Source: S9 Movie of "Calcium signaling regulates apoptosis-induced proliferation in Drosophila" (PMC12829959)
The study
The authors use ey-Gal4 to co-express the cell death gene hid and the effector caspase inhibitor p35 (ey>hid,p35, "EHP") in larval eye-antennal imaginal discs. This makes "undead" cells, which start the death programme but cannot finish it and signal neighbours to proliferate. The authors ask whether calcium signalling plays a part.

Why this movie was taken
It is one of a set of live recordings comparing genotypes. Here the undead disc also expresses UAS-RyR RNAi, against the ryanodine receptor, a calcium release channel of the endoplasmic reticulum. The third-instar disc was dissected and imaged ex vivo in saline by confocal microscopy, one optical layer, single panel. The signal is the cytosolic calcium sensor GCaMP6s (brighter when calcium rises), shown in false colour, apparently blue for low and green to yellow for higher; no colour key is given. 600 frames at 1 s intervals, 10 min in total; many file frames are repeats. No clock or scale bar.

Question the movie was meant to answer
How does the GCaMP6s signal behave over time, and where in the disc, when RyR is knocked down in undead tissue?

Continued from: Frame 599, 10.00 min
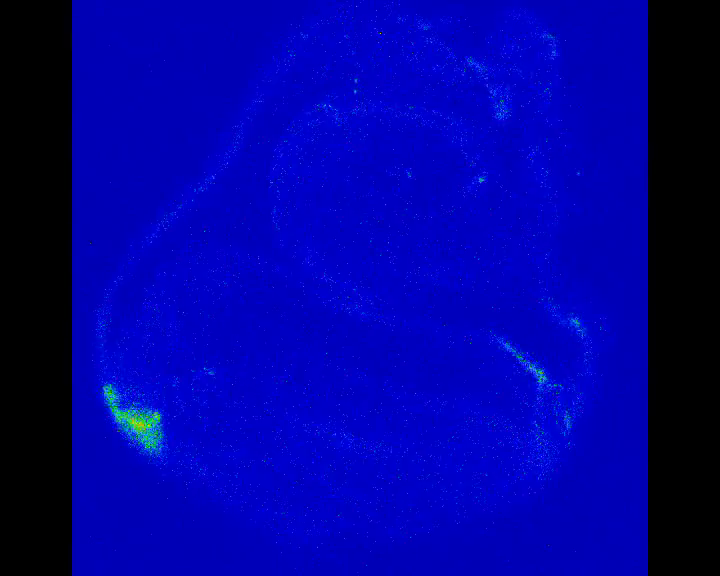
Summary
In undead disc cells, Hid activates Dronc while p35 blocks completion of death; Dronc then drives Duox-made reactive oxygen species, JNK signalling and mitogen release (PMC7371875). Cytosolic calcium reflects the balance between release or entry and removal by pumps such as SERCA. In this RyR-RNAi disc, most of the epithelium stayed near the GCaMP6s baseline for 10 min. One compact group of cells, at the lateral margin of the presumed eye lobe, kept a high signal throughout without spreading. Four small sites went through transients. The inner corner of the group rose from about 1.25 min, peaked near 1.67 min, was nearly back by 2.1 min, and then made two weak rises near 2.2 and 2.6 min. A patch deeper in the group rose modestly from about 4.4 to 4.9 min. The narrow outer tip rose from about 4.72 min, peaked at 5.40 to 5.45 min and was over by 5.9 min. A single small site near the opposite margin, outside the group, fired from about 6.9 to 7.2 min. These cells can still raise and clear calcium, but no wave recruited their neighbours.

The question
With RyR RNAi, the GCaMP6s signal is mostly low and steady. It is high only in the marginal group, and weaker along a fold, the opposite margin and patches near the antennal lobe. The group dims by about 16% over 10 min, but parts of the disc margin elsewhere dim as much, so bleaching or focus could explain most of it. The sister recordings give a comparison. The undead disc and the mock-RNAi undead disc have about ten times more of the frame bright, and about 135 and 55 local rises by a counting rule that finds 2 or 3 here. Discs with ey-Gal4 alone (4 rises), ey>p35 (11) and Dronc RNAi in undead tissue (none) are quiet, like this one. This fits RyR being needed for much of the undead calcium activity. It is one disc per genotype in one optical layer, with knockdown and gain unverified, so it supports that reading without proving it.

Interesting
1. The marginal group keeps a sharply bounded plateau. The persistence is certain; its cause is not. Discs with ey-Gal4 alone, ey>p35 or Dronc RNAi also have a compact bright patch at the eye margin, so it is probably a regional feature, such as more sensor or a different cell layer, rather than an undead or wound response. A co-expressed calcium-independent fluorophore and a membrane-integrity dye would test this.

2. Four sites fired at scattered times without recruiting neighbours. I am confident of the corner, tip and opposite-margin rises, and fairly confident of the modest one at 4.4 to 4.9 min. In wing discs, depleting IP3 receptors leaves similar local bursts of about 44 s in place of waves (PMC4980486), so weak release or weak coupling could produce this pattern. IP3-receptor or STIM/Orai knockdown, innexin knockdown and fast volume imaging would test the sources and links.

3. The inner corner gave a large rise and then two small ones about half a minute apart, before falling silent for the remaining 7 min. Partial refilling of stores, or channels slow to recover, could cause such a run-down. Confidence in the 2.6 min rise is good, in the 2.2 min one moderate, and in the mechanism low. An ER calcium sensor or SERCA inhibition would test it.

